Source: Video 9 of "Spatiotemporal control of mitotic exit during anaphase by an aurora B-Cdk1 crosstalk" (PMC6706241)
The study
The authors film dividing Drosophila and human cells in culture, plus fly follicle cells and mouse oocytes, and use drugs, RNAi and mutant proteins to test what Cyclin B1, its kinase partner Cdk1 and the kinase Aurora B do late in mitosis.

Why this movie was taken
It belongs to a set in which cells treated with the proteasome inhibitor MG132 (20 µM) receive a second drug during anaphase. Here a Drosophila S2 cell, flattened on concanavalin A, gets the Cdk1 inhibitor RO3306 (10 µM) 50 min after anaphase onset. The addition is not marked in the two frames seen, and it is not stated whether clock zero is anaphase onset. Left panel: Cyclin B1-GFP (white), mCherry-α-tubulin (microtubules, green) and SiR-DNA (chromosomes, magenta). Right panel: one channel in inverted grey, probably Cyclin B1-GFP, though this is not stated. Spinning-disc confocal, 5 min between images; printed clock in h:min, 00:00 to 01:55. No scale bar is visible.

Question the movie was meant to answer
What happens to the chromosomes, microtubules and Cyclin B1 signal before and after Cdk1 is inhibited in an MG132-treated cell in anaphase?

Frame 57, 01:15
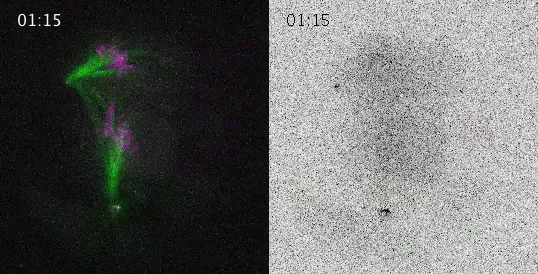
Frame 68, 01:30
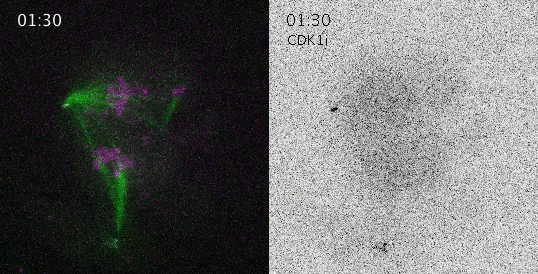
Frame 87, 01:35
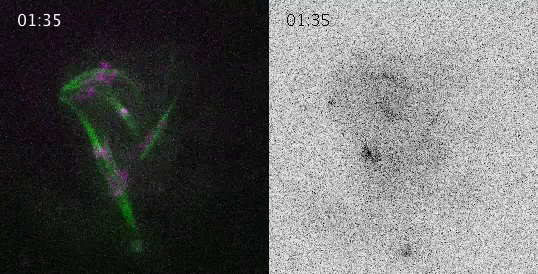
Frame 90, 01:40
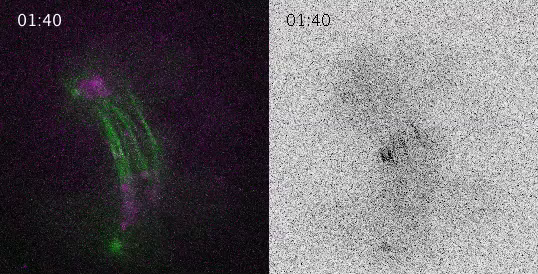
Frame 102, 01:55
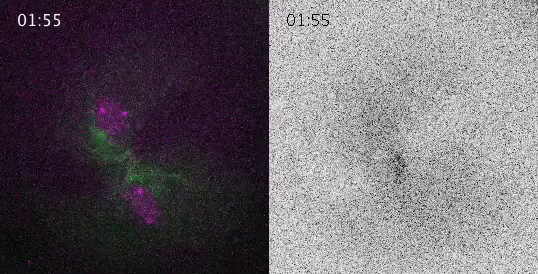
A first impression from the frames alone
Stray chromatids lie within their own narrow microtubule bundles just after Cdk1 inhibition. Seen: at 01:35 at least two separate narrow, tapering bundles with no visible centrosome each carry a piece of chromatin. In the shorter one the chromatin lies partway along and overlaps a faint Cyclin B1 streak. At 01:40 these have been replaced by parallel arrays. Inference: each chromatid may locally organise antiparallel microtubules, giving several small midzones that later zip into one. Chromosome-associated Aurora B, augmin or kinetochore nucleation could provide the cue. Projection of chromatin onto a passing bundle is the main alternative.

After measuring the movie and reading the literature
Stray chromatids sit on small separate microtubule bundles
In one arrested fly cell, two stray chromosome pieces lie on small microtubule bundles without a visible centrosome, but one such bundle was already there before Cdk1 was blocked, so the movie does not show that each piece builds its own miniature midzone.

What cannot be tested comes first. The claim that each chromatid organises its own antiparallel midzone needs microtubule polarity, a midzone or kinetochore marker and depth, and these movies have none. Zipping cannot be judged either: a single image, 01:35, shows the claimed state, and the next is 01:40.

What is seen is two thin bundles with no visible centrosome, each with chromatin, in one image of one cell. The chromatin is real. On both bundles the red and blue signal is 2.6-4 times the Cyclin B1 excess, against about 0.3-0.4 where Cyclin B1 is seen without obvious DNA.

The two differ. In the middle bundle the DNA is central and coaxial, with a local Cyclin B1 rise, and Cyclin B1 per tubulin exceeds that of half-spindles (0.57 against 0.15-0.41). This favours the first reader. On the right bundle the DNA lies mostly to one side and there is no local rise. So 1 of 2 bundles looks like a mini-midzone.

Timing speaks against the drug as the origin. In both images before the change, 01:25 and 01:30, a detached bundle on the right already ends at an isolated chromatid. In Video 5, which had no Cdk1 inhibitor, an extra chromatin-bearing pole without a Cyclin B1 centrosome is present in 3 of 3 images measured. In Video 7, stray chromatids hang on thin fibres that lead to a visible pole. Of three other movies opened, then, one shows such bundles, without this drug.

What changes afterwards is length and position. If the right bundle is the same object, it goes from 25-47 to 63-73 px and its DNA from the end to partway along. At 01:40 several parallel bundles carry Cyclin B1, as in the authors' midzones after Cdk1 inhibition (Fig. 7c; Fig. 2-figure supplement 1b).

Fig. 3c prints the pre-drug image of this cell with the right bundle, and skips 01:35; the passages read do not discuss the strays. Fibres and mini-poles made by S2 kinetochores are known (PMC9323100), as is lateral contact with bundles (PMC6003134). What remains new is one image of two such bundles soon after Cdk1 inhibition.

I commit, as inference, to loose chromatids' kinetochore fibres being remodelled during forced exit (about 65%). Projection or lateral capture is next (about 20%), chromatid-seeded mini-midzones last (about 10%). Interest is low.

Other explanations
1. Projection or lateral capture on a passing interpolar bundle (about 20%; can co-occur with the first). For: 1 of 2 bundles has its DNA off to one side; S2 metaphase kinetochores almost always also touch lateral bundles (PMC6003134). Against: in the other the DNA is coaxial. Test needed: z-stack; not available.

2. First reader's reading, each chromatid organises an antiparallel mini-midzone that later zips into the main one (about 10%). For: 1 of 2 bundles (middle) has central DNA and a local Cyclin B1 rise. Against: 1 of 2 (right) has none, and its bundle precedes the drug; zipping is not seen, with no image between 01:35 and 01:40. Tests needed: polarity, Aurora B or kinesin-6 marker, augmin or Aurora B loss; none available for this state.

3. The chromatin is Cyclin B1 shown in white (under 5%): rejected for 2 of 2 small bundles, partly true of the main-bundle spot.

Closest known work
Nearest opened: PMC9323100 (passages). Same: S2 kinetochores make bundles and mini spindle poles without centrosomes; it summarises Maiato 2004 on fibres growing from unattached kinetochores. Differs: after colcemid washout or in prometaphase, not anaphase arrest with Cdk1 inhibition.
PMC6706241 (source, passages and figures opened): same cell and same pre-drug bundle; the stray bundles after RO3306 are not discussed in passages read.
PMC6003134 (passages opened): S2 kinetochores with end-on fibres also contact lateral bundles; unperturbed fixed cells.
PMC6168254 (opening only): Subito/MKlp2 recruits gamma-tubulin complex to the equator in fly oocytes; a possible mechanism, in meiosis.
PMC8595645 (opening only): Aurora B gradient on anaphase kinetochores.
Left as new: one image of one cell in which two such bundles carry DNA partway along them within 5 min of the Cdk1-inhibitor label.

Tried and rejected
Frames 68-90 as a time series: rejected, 68-86 are one frozen image. First straight line missed the middle bundle; replaced by a curved path. DNA as disguised Cyclin B1: rejected for both small bundles. Lengthening as a threshold effect: rejected, present at 20, 33 and 50% thresholds.
Whole-bundle Cyclin B1 as midzone evidence: weak; half-spindles show 8-20 units too, with more tubulin.
Measurements that favour the first reader: Cyclin B1 at middle DNA 138 against 107 on tubulin alone, and 117 against 108 on the right (not fully independent, as Cyclin B1 contributes to red and blue); Cyclin B1 per tubulin at the middle spot above all five half-spindle points.
Discarded: two centrosome positions that missed, one half-spindle background with a bright flank (frame 45).

